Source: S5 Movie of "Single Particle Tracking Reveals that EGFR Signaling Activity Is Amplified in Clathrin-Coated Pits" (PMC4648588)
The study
The authors track single EGFR particles at the basal plasma membrane of living human MCF-7 cells by TIRF microscopy, and ask how receptor mobility and aggregation relate to signaling activity.

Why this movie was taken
It is used to compare receptor positions with clathrin. Serum-starved cells express SNAP-tagged EGFR, labeled at the cell surface with the dye Cy3, and EGFP-tagged clathrin light chain A. The cell was stimulated with 16 nM EGF for 10 minutes before this recording. Left panel: Cy3-SNAP-EGFR (grey); a fluorescent particle may be one molecule or a complex moving together. Middle: EGFP-clathrin (grey). Right: overlay, with EGFR in red and clathrin in green, so overlap looks yellow. The two channels were excited alternately, about 15 frames per second per channel, at 37°C. 150 frames; the printed clock runs from 0.0 to 10.0 s. Scale bar 5 µm.

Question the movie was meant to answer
How are EGFR particles distributed and how do they move relative to the clathrin signal in an EGF-stimulated cell?

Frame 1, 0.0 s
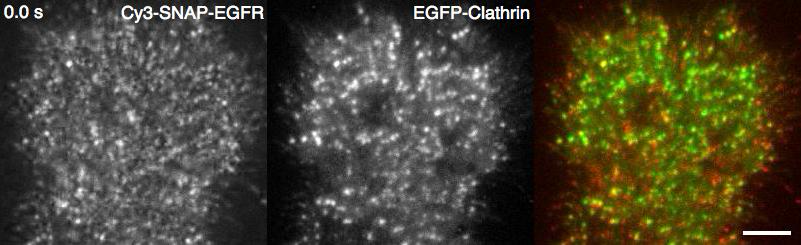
The basal membrane of this MCF-7 cell holds two systems that meet during signaling: EGFR, which diffuses in the membrane, and clathrin, which assembles on its inner face into coats. From other work, EGF binding drives EGFR to dimerize, cluster and phosphorylate its own tail. Adaptors such as Grb2, Cbl and AP2 then link it to clathrin coats, which on adherent surfaces last about a minute as pits and several minutes as flat plaques (PMC2731173). Ten seconds should therefore catch receptors moving among mostly persistent coats, testing whether clathrin sites hold the slower, larger EGFR particles.

Ten minutes into EGF, plenty of receptor remains at or near the surface. EGFR particles crowd the whole footprint, and a minority of much brighter ones probably carry several receptors, although crowding can also merge neighbors. EGFR is already concentrated at coats: about half of the brighter particles lie within 0.2 µm of a clathrin punctum, against roughly 7% expected by chance, and close to 60% of puncta carry an EGFR particle. The other bright half lies elsewhere, some of it in a clathrin-sparse strip in the lower left. Both signals thin out in a patch of the upper cell, where the membrane may simply sit farther from the glass.

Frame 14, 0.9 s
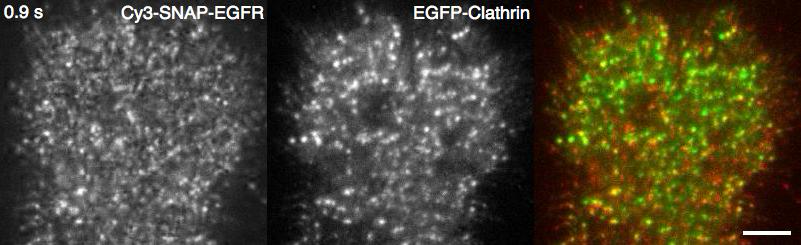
Within one second EGFR separates into two kinds of behavior, and clathrin marks much of the difference. About two thirds of the dim particles have no successor within 0.2 µm after 0.9 s, as expected for single receptors or small complexes diffusing in the membrane; about 0.1 µm²/s would carry a receptor roughly 0.6 µm in this time, though dye blinking and crowding also scramble the pattern. Bright EGFR on a clathrin punctum behaves differently: nearly nine in ten such particles are still there. Bright EGFR away from clathrin is intermediate, with about six in ten still in place against one in ten by chance. Coats therefore appear to hold receptors more firmly than the rest of the membrane does.

The clathrin puncta hold their places, with no clear coat gained or lost, so they act as a fixed map. Persistent EGFR in the lower left of the cell stays on clathrin. Of three bright groups around the lower edge of the clathrin-poor patch, the elongated one lies over two puncta and the lowest sits beside a row of them, but the core of the leftmost has none within about 0.7 µm. Coats are thus probably not the only restraint; clustering itself or the cortical actin mesh could contribute.

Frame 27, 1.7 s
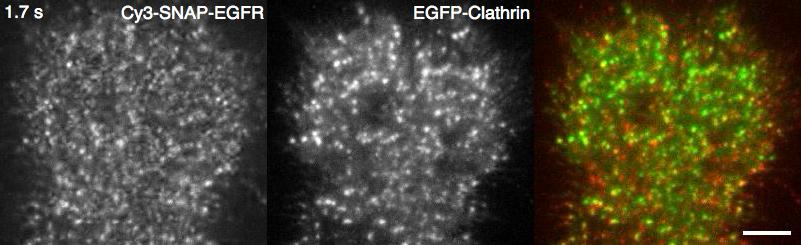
EGFR keeps sorting into freely moving and held particles, and the held ones are not all alike. In the upper left of the cell, one compact bright EGFR particle keeps its place to within roughly 0.1 µm throughout these 0.8 s and sits on a bright clathrin punctum, with little change in brightness. A receptor diffusing at 0.1 µm²/s would typically wander more than half a micron, so this one is probably tethered, plausibly through adaptors in a coat.

The bright EGFR groups bordering the clathrin-poor patch also stay put, but as broader patches that change outline; the elongated one loses up to about a third of its strength. They could be receptors jostling or exchanging within a confined area, although blinking or a slight change in membrane height could look similar. The elongated group lies along two clathrin puncta, whereas the leftmost core still lacks any.

To the right of the cell's centre, two EGFR particles about 1 µm apart, each on its own punctum, become joined by a faint streak from about 1.5 s, as if receptors were strung between neighboring coats. Dim EGFR reshuffles continually, while the clathrin puncta remain fixed, with no visible uptake.

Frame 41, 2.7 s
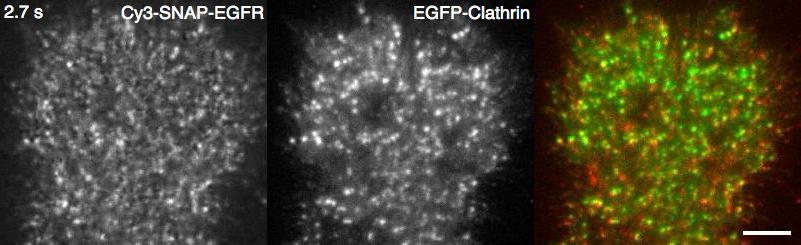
EGFR is still being held both on and off clathrin, and restraint now outlasts another full second. The compact particle in the upper left of the cell has kept its place on its clathrin punctum since the start, about 2.7 s, which strengthens the case for tethering at a coat. Of the EGFR groups bordering the clathrin-poor patch, the leftmost turns out to have two parts about 1.4 µm apart: a core without matching clathrin, and a lower part on a cluster of puncta. Both persist while their relative brightness flickers, so one group can span a coat and bare membrane.

To the right of the cell's centre, the two EGFR particles that each sit on a punctum are joined again by a thin line from about 2.3 to 2.6 s, with an extension about 1 µm long beyond them where clathrin is weak. By 2.7 s the link has faded but both particles remain. Receptors passing between neighboring coats, a shared membrane fold, or a thin tubule just under the membrane could each give such a link; the fixed ends argue against a structure gliding past. The clathrin puncta hold their positions.

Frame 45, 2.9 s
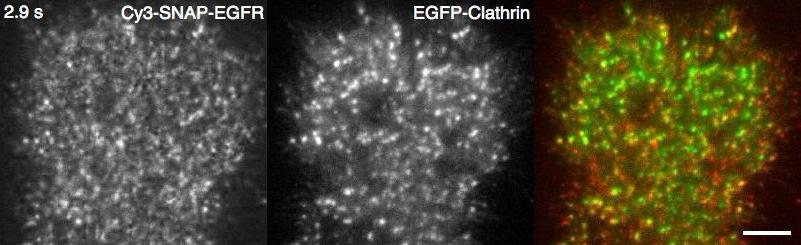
EGFR forms its link between coats again: to the right of the cell's centre, the two particles that stayed on their clathrin puncta are rejoined within about 0.1 s by a narrow line, 2-3 µm long with its extension, which keeps its position and orientation to 2.9 s. One receptor is unlikely to be drawing it, because ordinary diffusion is too slow to cover that length in a single exposure. Because the line returns to the same track and is anchored at two puncta, a lasting feature that receptors repeatedly occupy, such as a membrane fold, an actin-bounded lane or a tubule beside the coats, is more likely than chance alignment. Clathrin is weak under its outer part, so coats alone do not shape all of it.

Near the lower right margin, EGFR also lies in a bent row about 2.6 µm long, which stays as bright as before and follows a row of clathrin puncta. Below the clathrin-poor patch the groups remain in place, though both parts of the leftmost dim by a fifth to a quarter, which could be receptors leaving or dyes blinking. Clathrin keeps its map.

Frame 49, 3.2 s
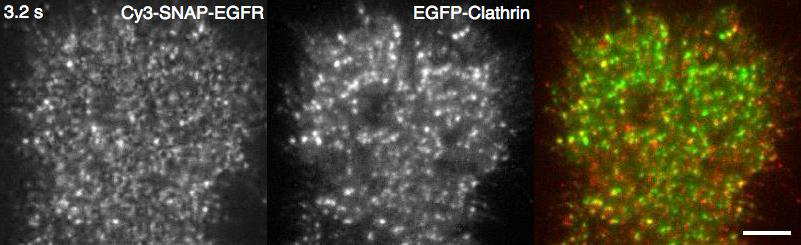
The EGFR link right of the cell's centre fades over about 0.3 s, but the two particles at its clathrin puncta stay. The outer part, where clathrin is weak, dims first, by 3.1 s, and the connecting stretch becomes faint and beaded. The lower particle is bright at 3.2 s on its punctum, with its partner about 1 µm away on the other. So what disappears is the EGFR between and beyond coats, while the EGFR on coats remains. Receptors at 0.1 µm²/s would each spread roughly 0.35 µm in this time, enough to blur a thin line; a tubule or fold leaving the evanescent field also fits, and dye blinking could contribute.

At the lower right margin, a bright EGFR particle changes outline but stays within a few tenths of a micron on a clathrin punctum, and the compact upper-left one remains bright at its site. Clathrin itself holds its map, so receptors rearrange around coats that show no visible turnover.

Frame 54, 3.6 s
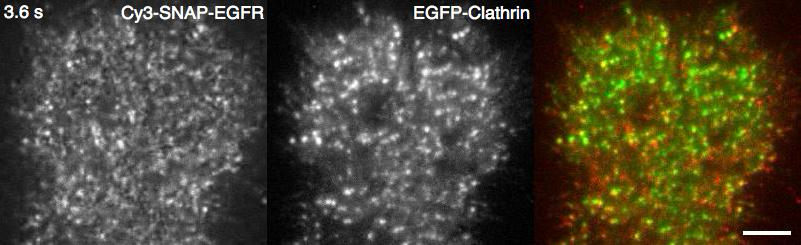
EGFR signal shifts between two parts of one held group while both stay anchored. Below the clathrin-poor patch, the leftmost group changes between 3.2 and 3.4 s from a compact particle into an uneven band about 1.5-2 µm long: its core, which has no matching clathrin, loses about a third of its strength, while the lower part, on a cluster of clathrin puncta about 1.4 µm away, strengthens. Neither part moves, and two bright neighbors keep their places. Receptors could be passing from bare membrane to the coats, which at about 0.1 µm²/s would take several seconds for a single receptor to cover, so independent gains and losses or blinking at two standing sites are at least as likely as one complex travelling.

The compact upper-left EGFR particle stays within about 0.1 µm at its clathrin site and keeps most of its brightness, changing by little more than a tenth, so its hold now covers the whole 3.6 s. That steadiness fits several receptors tethered together, and the clathrin beneath shows no clear change, so there is no sign of uptake.

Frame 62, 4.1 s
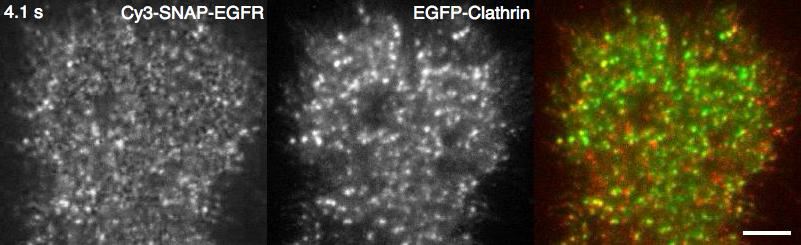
EGFR brightness changes at several held sites in this half second, but positions do not. Below the clathrin-poor patch, the uneven leftmost band thins by 4.1 s and does not travel. The lowest particle, just beside a row of clathrin puncta, stays within about 0.1 µm and remains bright. The elongated group, which lies over two puncta, fades unevenly from about 3.9 s and has lost roughly a third by 4.1 s. Fading without displacement fits blinking, bleaching, or single receptors leaving a cluster by diffusion. A whole complex moving off is less likely, since no bright particle is seen departing.

The compact EGFR particle at the lower right margin, on a clathrin punctum, holds within about 0.2 µm although it too dims by about a third near 4.0-4.1 s. The beaded EGFR streak beside it flickers in outline along a row of puncta, as receptors spread over neighboring coats would. Clathrin keeps its map. Over this interval nearly nine in ten bright EGFR particles on clathrin keep their place, against about half of those off it, so coats remain the firmer hold though not the only one.

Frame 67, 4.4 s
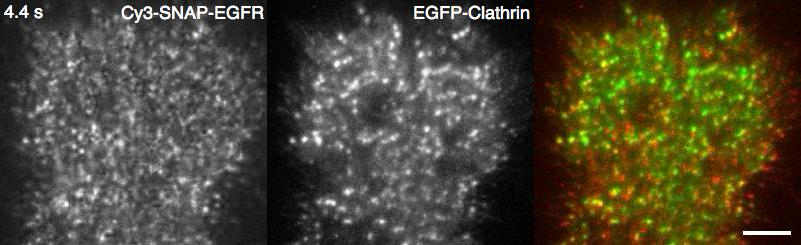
EGFR now shows that dimming in place need not be final. Beside the clathrin-poor patch, the elongated EGFR group that faded over two clathrin puncta weakens a little further, then regains some brightness by 4.3-4.4 s at the same site. Permanent bleaching alone cannot explain that recovery; dye blinking, receptors re-entering the area or a small shift in membrane height could.

The leftmost group changes too: its core, without matching clathrin, brightens by over a third from 4.1 to 4.4 s while the part on the puncta below it weakens, the reverse of the change at 3.2-3.6 s. The lowest neighbor stays within about 0.1-0.2 µm and dims only slightly. Brightness therefore changes faster than position, so these sites seem to outlast the signal from any one receptor, as coats or confined areas would.

At the cell's left edge, a compact EGFR particle holds within 0.1 µm on a trio of clathrin puncta. Clathrin shows no visible turnover, while dim EGFR between the held sites keeps reshuffling.

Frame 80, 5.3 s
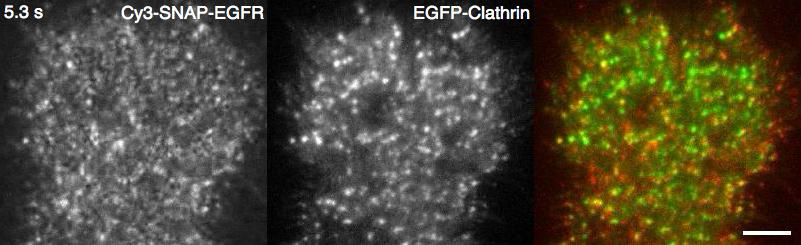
EGFR sites now prove longer-lived than their shapes. Beside and below the clathrin-poor patch, the three neighboring groups all stay within a few tenths of a micron for these 0.9 s while their outlines keep changing. The lowest keeps a steady core beside a row of clathrin puncta, while a tail toward another punctum bends it into an arc at about 4.6 s and again at 5.2 s. In the leftmost, signal returns to the lower part on clathrin as the core without clathrin weakens. Freely diffusing receptors should have blurred such groups together, so restraint at a set of standing sites, some of them coats, is plausible; the clathrin-free core still needs another explanation, such as clustering, a membrane fold or an actin corral.

In the lower left of the cell, a bright EGFR cluster holds its place on clathrin puncta throughout, although it becomes more ragged by 5.3 s. In the upper left, the compact particle stays within about 0.1 µm on its punctum with nearly constant brightness, as several receptors tethered in one coat would. Clathrin shows no visible turnover.

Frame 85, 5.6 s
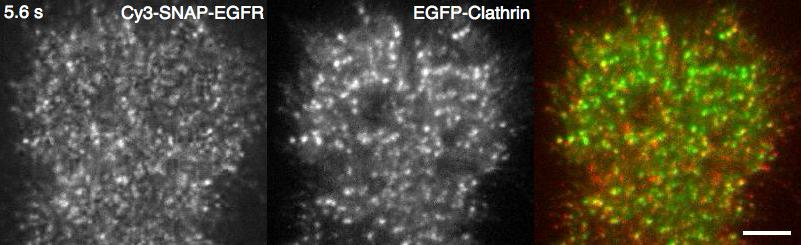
EGFR keeps its two kinds of behavior over these 0.3 s, a short stretch that adds detail rather than a new event. The compact particle at the lower right margin, on a clathrin punctum, stays within about 0.1 µm and brightens by roughly a quarter, at the site noted at 3.2 and 4.1 s, so the dimming there was not permanent. A receptor diffusing at 0.1 µm²/s would typically move about 0.35 µm in this time, so tethering still fits better, though this interval alone is a weak test.

The elongated EGFR group beside the clathrin-poor patch also holds its place but becomes more uneven: the end over one punctum dims by about a quarter while the end over the other does not. Nearer the right side, a short EGFR streak between two particles on clathrin changes outline without travelling, as receptors jostling between coats or blinking dyes would.

The compact upper-left particle is essentially unchanged on its clathrin site. Clathrin shows no accompanying change, so there is no sign of uptake.

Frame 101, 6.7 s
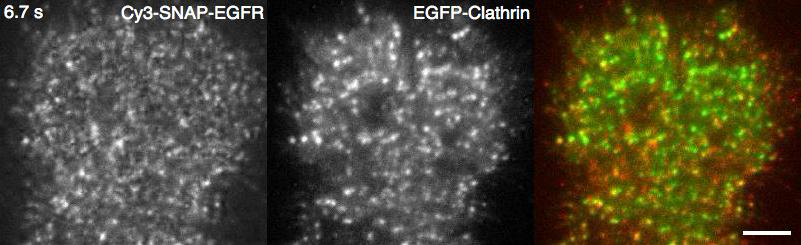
EGFR rearranges over a standing set of coats near the cell's left edge: a group lying on three clathrin puncta, occupied since well before this interval, condenses by 5.8 s, draws out by 6.0 s into a bright streak roughly 2 µm long, and is shorter and more broken by 6.2 s. The summed signal rises by less than a tenth, so few receptors, if any, need to arrive; their redistribution among neighboring coats fits best, with dye blinking or a slight tilt of the membrane also possible. A more diffuse group, with a clearly weaker peak, remains on the same puncta to 6.7 s. Clathrin shows no matching flare.

Below the clathrin-poor patch, the lowest EGFR group goes from an arc to two peaks about 1.5 µm apart at 6.5 s, then back to an uneven band, the second peak lying at a neighboring punctum while the core stays bright. The leftmost group keeps its clathrin-free core, while its part over clathrin fades almost completely near 6.6 s and returns within 0.1-0.2 s. The elongated group weakens mainly at one end.

The compact upper-left EGFR particle stays within about 0.1 µm at its clathrin site for the whole 1.1 s. Clathrin shows no visible turnover.

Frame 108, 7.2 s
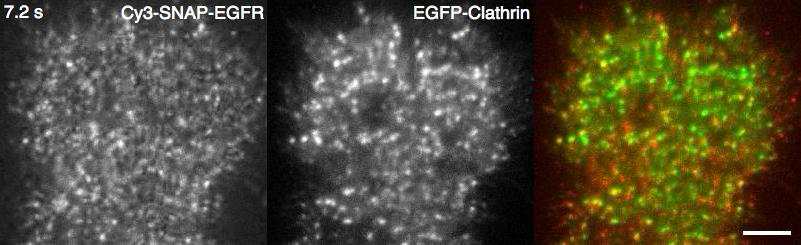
EGFR shows both loose and firm restraint over this half second. Just below the cell's centre, EGFR forms a faint beaded line about 4 µm long, clearest from about 6.8 to 7.1 s. Its brightest beads sit on clathrin puncta and were there before, while the fainter signal joining them comes and goes. The line is therefore better read as a row of occupied coats with mobile receptors between them than as a separate structure.

Below the clathrin-poor patch, three bright EGFR groups stay in place. The lowest keeps a compact core beside a row of puncta while a diagonal tail, pointing to another punctum, strengthens at about 7.0 s and weakens again, as if loosely held receptors, or blinking dyes, surround a firmer assembly.

In the lower left, the cluster on clathrin puncta also stays put, though it dims by about a third by 7.2 s. Smaller EGFR particles above it, where clathrin is sparse, repeatedly rearrange within 1-2 µm. That contrast fits coats helping to hold receptors: across the cell in this interval, 85% of bright particles on clathrin keep their place and only about half of those off it. Clathrin itself does not visibly change.

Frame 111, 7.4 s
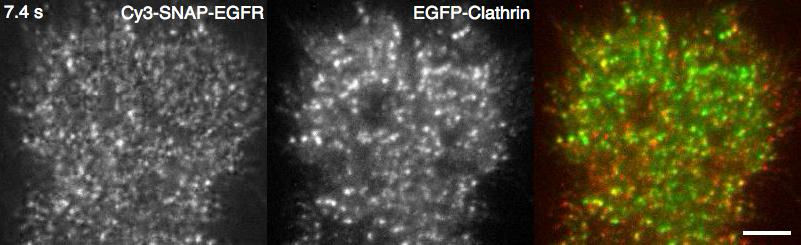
EGFR remains restrained at the sites already described, and these 0.2 s bring no new event. Below the clathrin-poor patch, the three bright EGFR groups stay within about 0.2 µm, and the lowest, beside its row of clathrin puncta, tightens into a rounder core as its tail becomes hard to see. The elongated group brightens at the end over one of its two puncta. Even a receptor diffusing at 0.1 µm²/s would typically move only about 0.3 µm in this time, so it is their long history that argues for restraint.

Farther right, a bright EGFR particle on a clathrin punctum dips by about a quarter at 7.3 s and recovers by 7.4 s without moving, as blinking or a brief exchange of receptors at a coat would produce. In the clathrin-sparse lower left, two small particles weaken and become clear again at the same positions, so some of the rearrangement reported there may be flicker rather than movement. Clathrin shows no visible turnover.

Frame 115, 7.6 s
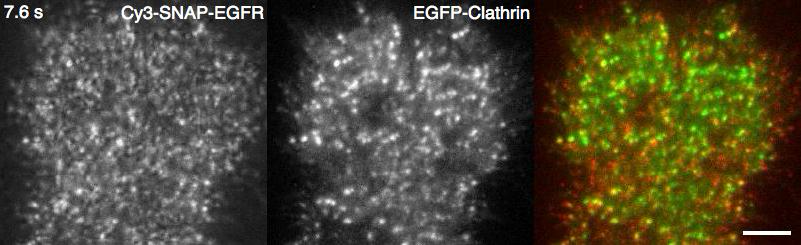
EGFR stays held at the known sites while signal within them shifts, again faster than the sites themselves move. Beside the clathrin-poor patch, the elongated group spreads from a compact spot into a wedge and shows two close peaks by 7.5 s: the end over one clathrin punctum loses about a quarter of its strength as the end over the other, roughly 0.6 µm away, gains nearly half. Receptors could be passing between two adjacent coats, a distance diffusion at 0.1 µm²/s typically covers in about 0.8 s, but independent blinking at two occupied coats fits as well. The lowest group, by contrast, stays bright in the same place throughout, as a larger tethered or clustered assembly would.

Near the lower-left margin, where clathrin is sparse, a faint EGFR streak 2-3 µm long becomes clearer by 7.6 s as a neighboring particle dims. A membrane fold or chance alignment could produce it, but video compression can exaggerate such straight lines, so it is weak evidence.

The compact upper-left EGFR particle remains at its clathrin site, and clathrin shows no visible turnover.

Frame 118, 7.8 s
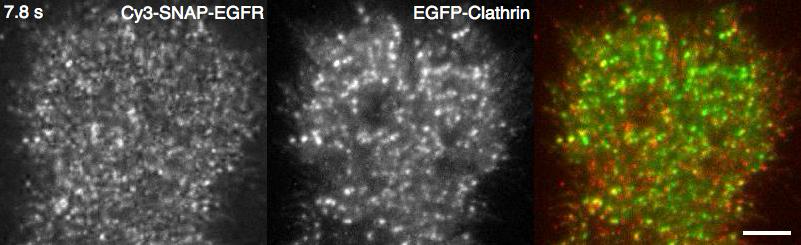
EGFR stays anchored at the established sites while the signal inside them keeps redistributing, and these 0.2 s bring no clear uptake or long movement. Of the groups around the lower edge of the clathrin-poor patch, the leftmost is drawn out into an uneven band roughly 2 µm long by 7.8 s, reaching from its clathrin-free core to the puncta below it. The elongated group shifts its brightness back from one of its two puncta to the other, and the lowest stays compact. Several receptors shifting within one area, or different dyes blinking on, would explain this better than one complex travelling.

A compact EGFR particle farther right, on a clathrin punctum, keeps its place and most of its brightness.

In the lower left, the EGFR cluster on clathrin puncta also holds its position; it dims at about 7.7 s and is bright again by 7.8 s, so the dip is a flicker of dyes or a fast exchange rather than loss of the assembly. The faint streak near the lower-left margin is no longer distinct, which further weakens it as evidence for a fold. Clathrin keeps its map.

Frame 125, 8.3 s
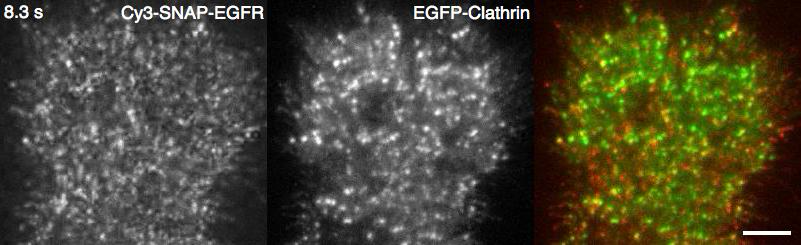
EGFR lines up along a row of coats, as at the earlier lines whose beads sat on puncta. At the upper-left rim of the clathrin-poor patch, a ragged EGFR group condenses into a short band by 8.2 s, then extends into an uneven diagonal line roughly 3-4 µm long by 8.3 s. It runs along a row of bright clathrin puncta that was already there. Several receptors sampling neighboring coats, or the contact edge of the membrane where the patch lifts away, could give this line; a chance pattern is also possible at this age.

Below the patch, the EGFR groups keep their places. The leftmost, drawn out at 7.8 s, becomes shorter and more broken, with a spot at its clathrin-free core and another on the puncta below. The elongated group lies as a slanting streak across its two puncta. This again fits rearrangement or blinking within lasting sites. The compact upper-left particle stays within about 0.1 µm at its clathrin site with steady brightness. Clathrin shows no visible turnover.

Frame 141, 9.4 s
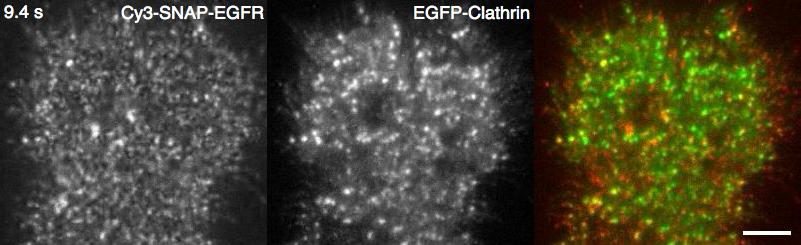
EGFR keeps returning to the same sites, so these places keep their receptors or readily regain them. The diagonal line along the coats at the rim of the clathrin-poor patch persists to about 8.9 s and is gone by 9.1 s. A life of roughly 0.8 s on a standing row of puncta makes chance alignment less likely; receptors briefly sharing neighboring coats, or the membrane edge moving closer to the glass, fit better.

Of the groups below the patch, the leftmost brightens at its core, where clathrin is absent, and is a strong, uneven cluster by 9.2-9.4 s, while its part over the clathrin puncta falls from about 8.5 s to less than half. The elongated group tightens into a bright compact wedge over its two puncta. No bright complex is seen arriving, so receptors gathering locally, dyes recovering from blinking, or membrane nearing the glass all fit.

Farther right, several small EGFR particles, each on a clathrin punctum, stay within about 0.1-0.3 µm for the whole 1.1 s, as does the compact upper-left one, steadily bright. Clathrin shows no visible turnover.

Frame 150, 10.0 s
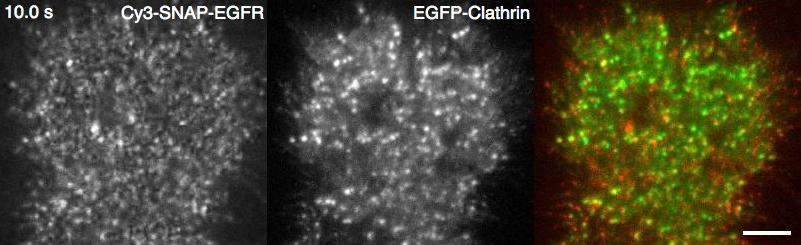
EGFR reappears at a known coat site within one held group. Below the clathrin-poor patch, the leftmost cluster lengthens from about 9.6 s, and by 9.9-10.0 s it shows a bright core with a small particle about 1.3 µm away. That particle lies on the clathrin puncta that carried EGFR earlier and had gone dim, and the core has not moved or weakened. So the coat has probably regained signal, by receptors arriving or dyes recovering, and nothing shows the core shedding it. The lowest group stays bright, the elongated one fades at one end, and both the lower-left cluster and the compact upper-left particle remain on clathrin.

Over the ten seconds, most dim EGFR reshuffles quickly, while over half of the spatial pattern of EGFR is standing. Of the sites occupied more than four fifths of the time, about three quarters lie on clathrin, and bright EGFR on clathrin keeps its place more often than bright EGFR off it. A smaller set, like this leftmost core, persists with little clathrin beneath. Coats are thus probably the main restraint, with clustering or membrane and actin barriers holding others. Clathrin shows no clear turnover, and no uptake is visible, as expected from so short a recording.

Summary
EGFR diffuses in the basal membrane, while clathrin assembles coats beneath it that can capture activated receptors through adaptors such as AP2 and Grb2 (known from other work). Ten minutes into EGF, abundant EGFR remains at or near the surface. Most dim EGFR particles reshuffle within a second (0.0 to 0.9 s), probably single receptors or small complexes, yet about 60% of the spatial variation in EGFR signal is a standing pattern that lasts the ten seconds. Most of its persistent sites lie on clathrin: the upper-left particle stays within about 0.2 µm on one punctum from 0.0 to 10.0 s with nearly steady brightness, and a lower-left cluster also persists on clathrin. The leftmost group below the clathrin-poor patch joins a lasting core without clathrin to a part on puncta 1.4 µm away, and signal rises and falls at each without travel. EGFR lines at 2.3-3.1 and 8.2-8.9 s run between or along standing coats. Clathrin puncta keep their map, with no clear coat turnover or receptor uptake.

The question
The movie answers much of it. EGFR is spread across the footprint but concentrated at coats: averaged over the movie, 57% of the brighter particles lie within 0.2 µm of a clathrin punctum, against about 7% when the clathrin map is displaced, so the overlap is not chance. Two thirds of puncta carry a standing EGFR site. Clathrin is nearly stationary. After one second, 86% of bright EGFR on clathrin is still in place, 53% of bright EGFR off clathrin, 36% of dim EGFR, and 10% by chance. EGFR is thus held most firmly at coats, while a minority persists without them (leftmost core, 3.2 and 10.0 s). Bleed-through of clathrin signal is an unlikely cause, because some of the brightest puncta carry almost no EGFR. This cell alone cannot show what EGF changed. In companion movies EGFR in one unstimulated cell kept its place less often (22% of the brightest particles after one second, against 30-53% in three EGF-treated cells including this one), but cells and signal levels differ. In other cell types EGF raises EGFR overlap with clathrin (PMC11188102), and removing clathrin makes ligand-bound EGFR more mobile (PMC10170156).

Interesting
First, a minority of bright EGFR persists with little clathrin beneath it. This could be clustering, an actin corral, a clathrin-independent entry site or an endosome near the glass. I am sure of the persistence, unsure of the cause. Tests: mild actin disruption, clathrin or AP2 knockdown, an acid wash or pH-sensitive EGFR tag to separate surface from endosomal receptor, and markers such as endophilin or EEA1.

Second, signal rises and falls at neighboring sites that do not move (leftmost group, 3.2-3.6, 4.1-4.4 and 8.4-9.6 s; elongated group, 7.4-7.8 s), and transient EGFR lines link coats. Receptors may pass between adjacent coats. Confidence is low, because dye blinking or membrane height could do the same. Tests: sparse labeling in two colors, a fixed-cell blinking control and a membrane marker.

Third, about a third of clathrin puncta, including some bright ones, lack a standing EGFR site. They may carry other cargo, or only certain coats may recruit EGFR. I am fairly sure of the pattern, though unlabeled receptor would be missed. Tests: imaging transferrin receptor and Grb2 or AP2 alongside EGFR for several minutes.

